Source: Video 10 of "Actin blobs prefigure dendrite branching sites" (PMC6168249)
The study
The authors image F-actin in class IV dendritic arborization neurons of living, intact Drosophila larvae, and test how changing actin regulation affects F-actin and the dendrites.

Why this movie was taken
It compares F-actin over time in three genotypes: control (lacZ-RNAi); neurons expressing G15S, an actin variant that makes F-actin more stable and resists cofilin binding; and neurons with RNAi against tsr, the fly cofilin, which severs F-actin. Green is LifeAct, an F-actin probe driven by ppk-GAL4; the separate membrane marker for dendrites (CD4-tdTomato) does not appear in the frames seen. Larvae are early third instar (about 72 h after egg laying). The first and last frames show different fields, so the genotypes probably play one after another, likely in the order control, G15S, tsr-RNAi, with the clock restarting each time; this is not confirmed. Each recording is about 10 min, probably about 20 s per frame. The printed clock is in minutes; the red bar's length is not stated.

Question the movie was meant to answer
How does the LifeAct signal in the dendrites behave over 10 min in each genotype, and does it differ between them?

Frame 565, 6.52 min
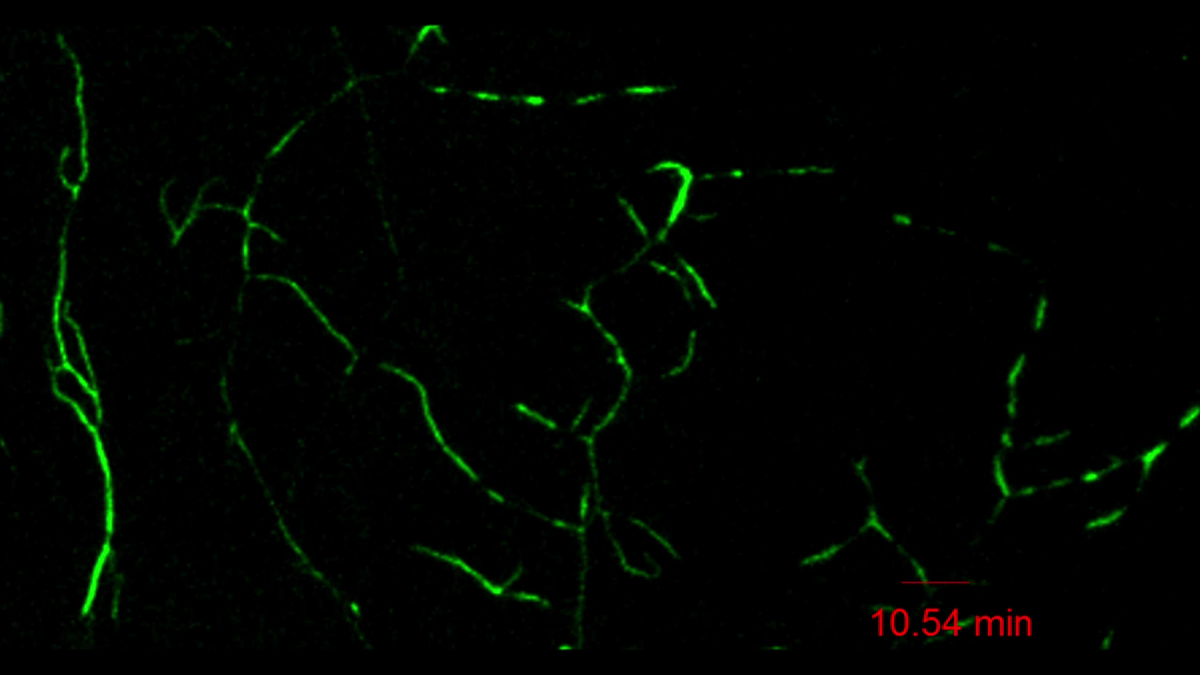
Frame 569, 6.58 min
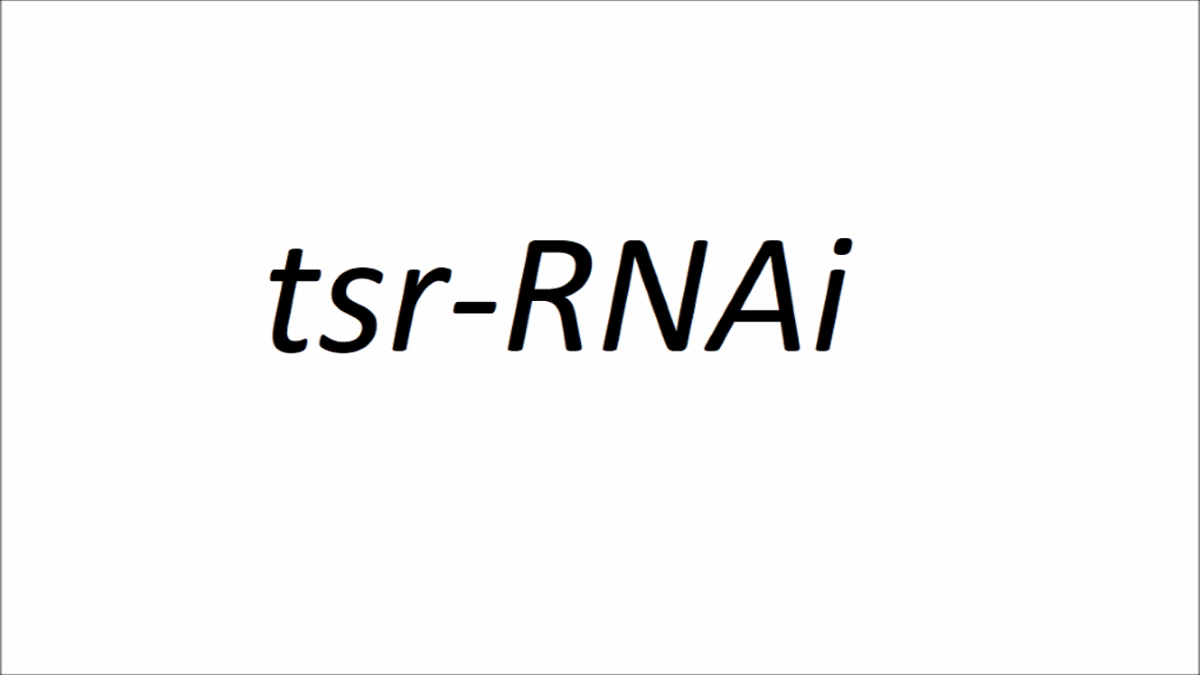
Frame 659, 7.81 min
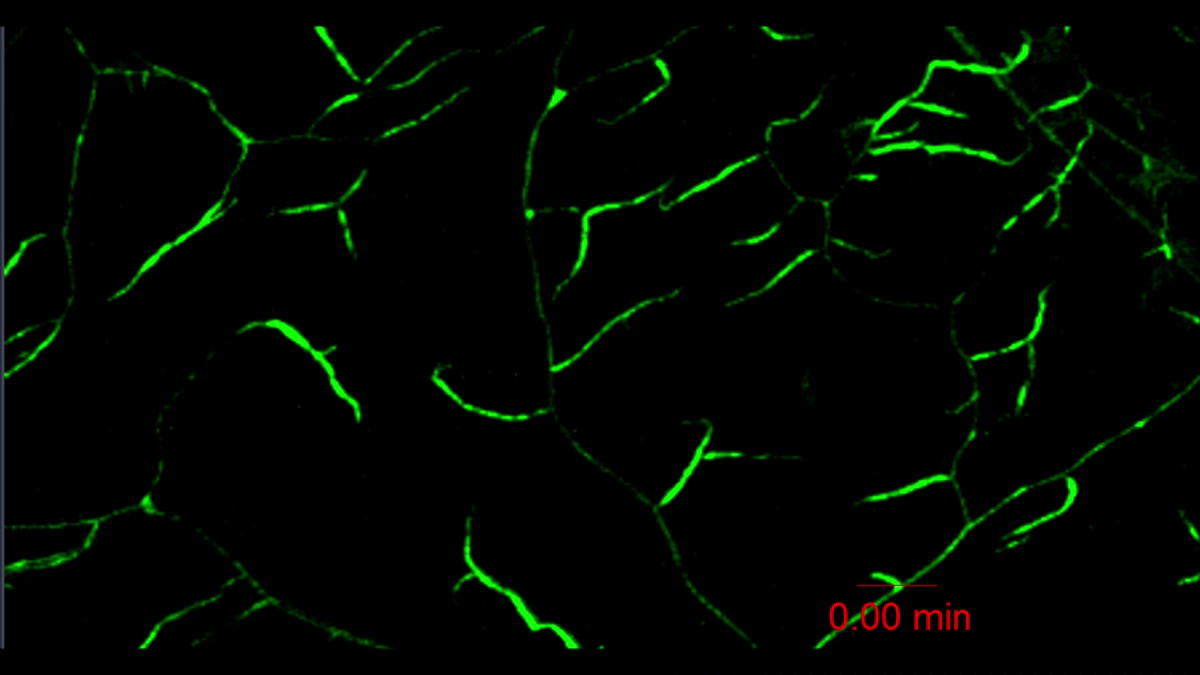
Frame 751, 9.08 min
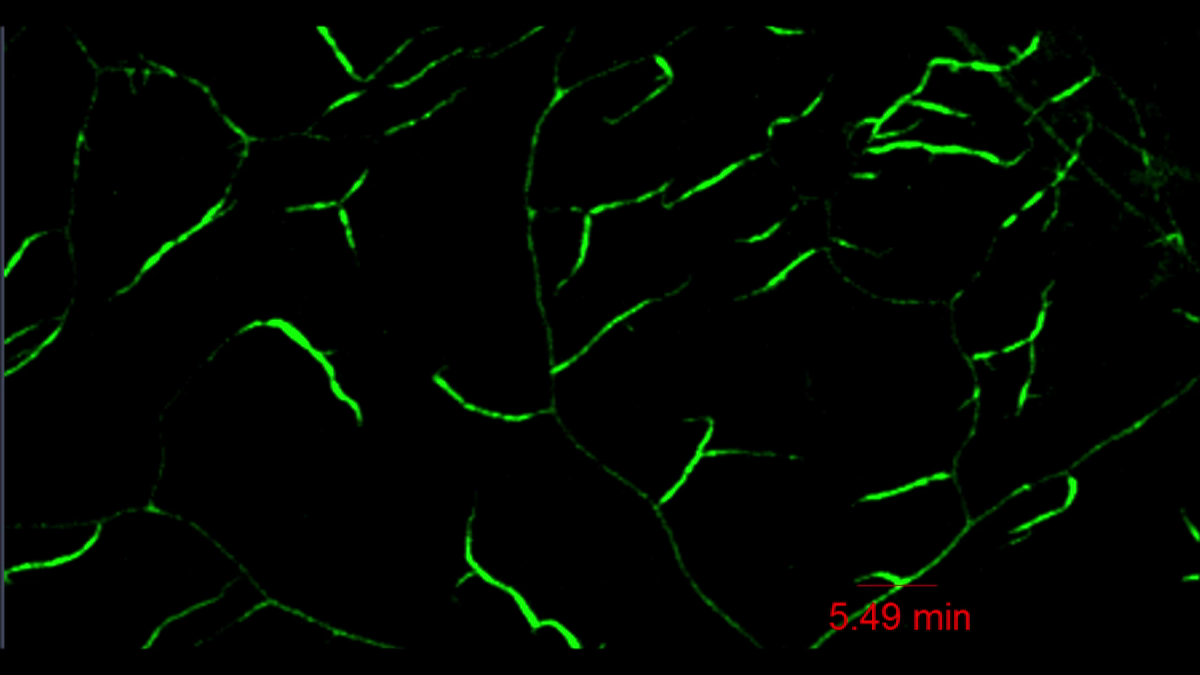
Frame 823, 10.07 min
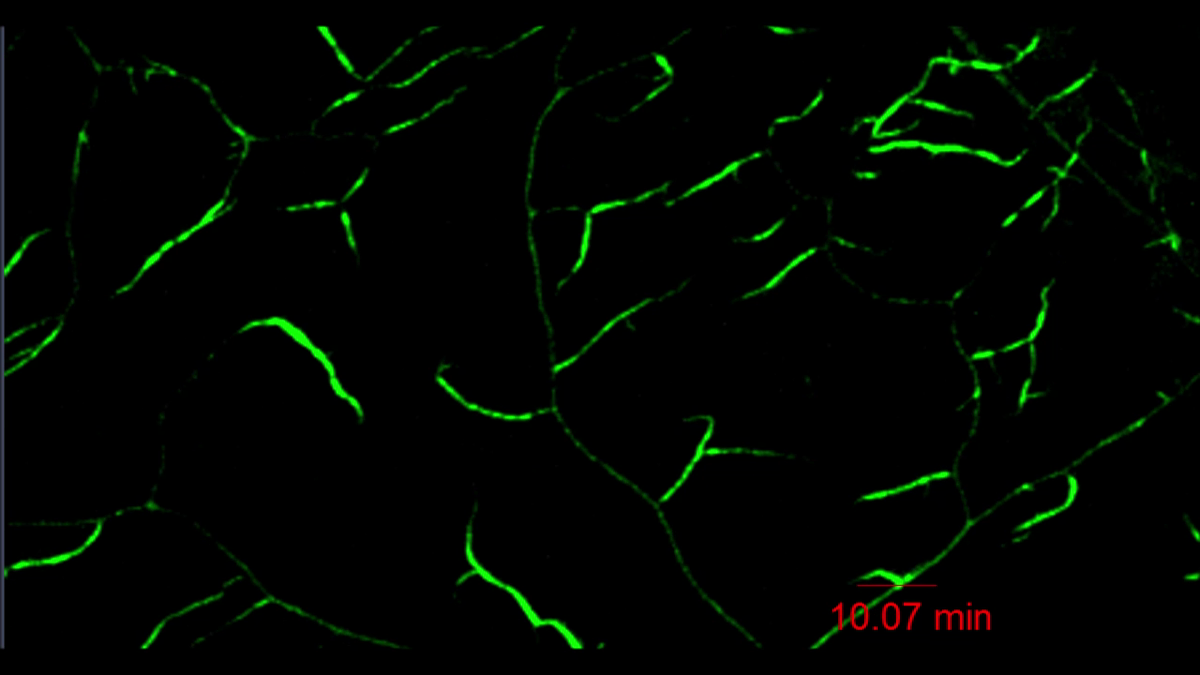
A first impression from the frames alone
The usual relation between shaft and side branch looks inverted when cofilin is lowered. Seen: the tsr-RNAi parent dendrites carry only a thin weak LifeAct line while side branches begin abruptly with thick F-actin; the control main branch is well labelled and its side branches patchy. Inference: stable filaments in terminals may lock up actin or LifeAct and starve the shaft, meaning severing normally keeps actin shared across the arbor. Field choice, expression and display scaling could mimic this.

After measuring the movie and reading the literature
Dim shafts, bright twigs in cofilin-poor dendrites
In the one cofilin-knockdown field shown, 16 of 18 side branches carry more F-actin label than the parent dendrite beside them, but 7 of 8 control side branches off the main trunk do so too, more mildly, so this film does not show that cofilin loss starves the shaft.

The tests that would decide this cannot be run on the movie: it has no membrane channel, no matched branch order and one field per genotype. What follows describes three fields, not three genotypes.

Class IV neurons normally carry F-actin unevenly, with more in proximal and terminal dendrites (source text). The first reader thought this relation was inverted when cofilin is lowered, with twigs starving the shaft.

Seen: in the tsr-RNAi field, shafts have a median peak of 51 and side branches 150 (ratio 0.34); control gives 0.76 and G15S 0.70. At tsr junctions the side branch is brighter at 16 of 18, over twofold at 14. In control it is brighter at 9 of 16.

This is not shown to be an inversion. The comparison used the best-labelled control trunk. At eight control junctions away from it the side branch is brighter at seven, by about twofold. I chose that subset after seeing the data. tsr shafts do not differ detectably from non-trunk control shafts in display units (p=0.65, five control shafts). The tsr twigs are brighter, but gain between recordings is uncalibrated.

Several measurements go against my ordinary reading. The tsr ratio is below the control non-trunk ratio in 98-99% of bootstraps and below G15S in 99%. The width order does reverse: shafts are wider than twigs in control, narrower in tsr, although saturation could widen twigs. Near-empty shaft points are 12% in tsr and 6% in control. Black subtraction and gain do not turn the whole control field into the tsr one, though 40 grey levels added to tsr gives 0.48, the control non-trunk level.

The paper has the needed normalisation for two compartments. In seven tsr-RNAi and nine control neurons, LifeAct over membrane marker is not significantly different in proximal or terminal dendrites, and the authors call the distribution comparable. By eye, the tsr-RNAi arbor in Fig. 3C is weak in intermediate shafts, but so are the G15S, Act42A and ena-DN arbors; control looks somewhat better labelled. Intermediate shafts were not quantified.

The starvation mechanism is untested, and the indirect evidence is mostly contrary: proximal signal is not lower, and new tsr twigs carry less LifeAct than control ones, which does not settle established twigs. The authors discuss monomer loss only for blob size.

I infer that this is mostly the known layout sampled in different parts of the arbor, about 70%. Stronger F-actin in established twigs is the main rival. A steeper shaft-to-twig step remains possible and unproven. The decisive test is LifeAct over tdTomato in parent and child at the same junctions, matched for order and distance from the soma, across neurons.

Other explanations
1) Cofilin loss strengthens persistent F-actin in established twigs without emptying shafts (about 20%). For: brighter tsr twigs, shafts like control non-trunk shafts; static signal in the paper (Fig. 3E-G). Against: terminal LifeAct/tdTomato 0.6 against 0.5 is n.s.; gain unknown.
2) First reader's mechanism, twigs lock up actin or LifeAct and starve shafts (about 5%). Untested: no total actin, second probe or rescue. For: ratio 0.34; 12% near-empty shaft points against 6%; authors say less monomer might shrink blobs. Against: proximal LifeAct/tdTomato not lower; tsr shafts like control non-trunk shafts; no consistent trend in 10 min; new tsr twigs carry LESS LifeAct (0.6 against 1.0), and the Fig. 4C example has a labelled parent beside a dim new twig. New twigs do not settle established ones.
3) Display scaling alone (under 5%). Offsets to 40 and gain to 3 leave control at 0.65-0.84; adding 40 to tsr gives 0.48. It cannot account for the whole-field control contrast but could account for the non-trunk one; saturation would understate tsr contrast.
4) Caliber, focus or depth: not testable without the membrane channel; not given a separate probability.

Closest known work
Nearest, opened: PMC6168249 (source): same neurons, probe and knockdown; terminal and proximal enrichment, n.s. in tsr-RNAi. Left as new: only a possibly steeper intermediate-shaft-to-twig step, unproven.
PMC8534399 (da neuron actin review, opened at passages): loss of Tsr gives fewer, more static, smaller patches; tao-RNAi raises LifeAct in main AND terminal branches; no tsr shaft/twig imbalance in the passages read. PMC7202059 (PP2A and pruning, opened at passages): tsr in c4da pruning, different stage and question.
Abstract openings only, not opened: PMC4678118 (ADF/cofilin1 loss, stress fibres accumulate, not neurons), PMC10095360 and PMC8188613 (F-actin maps of da arbors), PMC4960234 (CAP2 loss, F-actin accumulation in cultured neurons).

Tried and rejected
A check returned no output and is not used; rerun in checks. A check output was truncated. The 'offset to equalise vs all' of 254 has no physical meaning; a check replaces it. Frame checks: title cards at genotype changes, repeated or blended frames within recordings, mean signal falls about 9% in control and 13% in tsr, background mostly clipped to zero. Published figures were judged by eye; they were not measured. V1-V4, V7 and V8 were not opened; their descriptions in the paper do not mention tsr-RNAi.

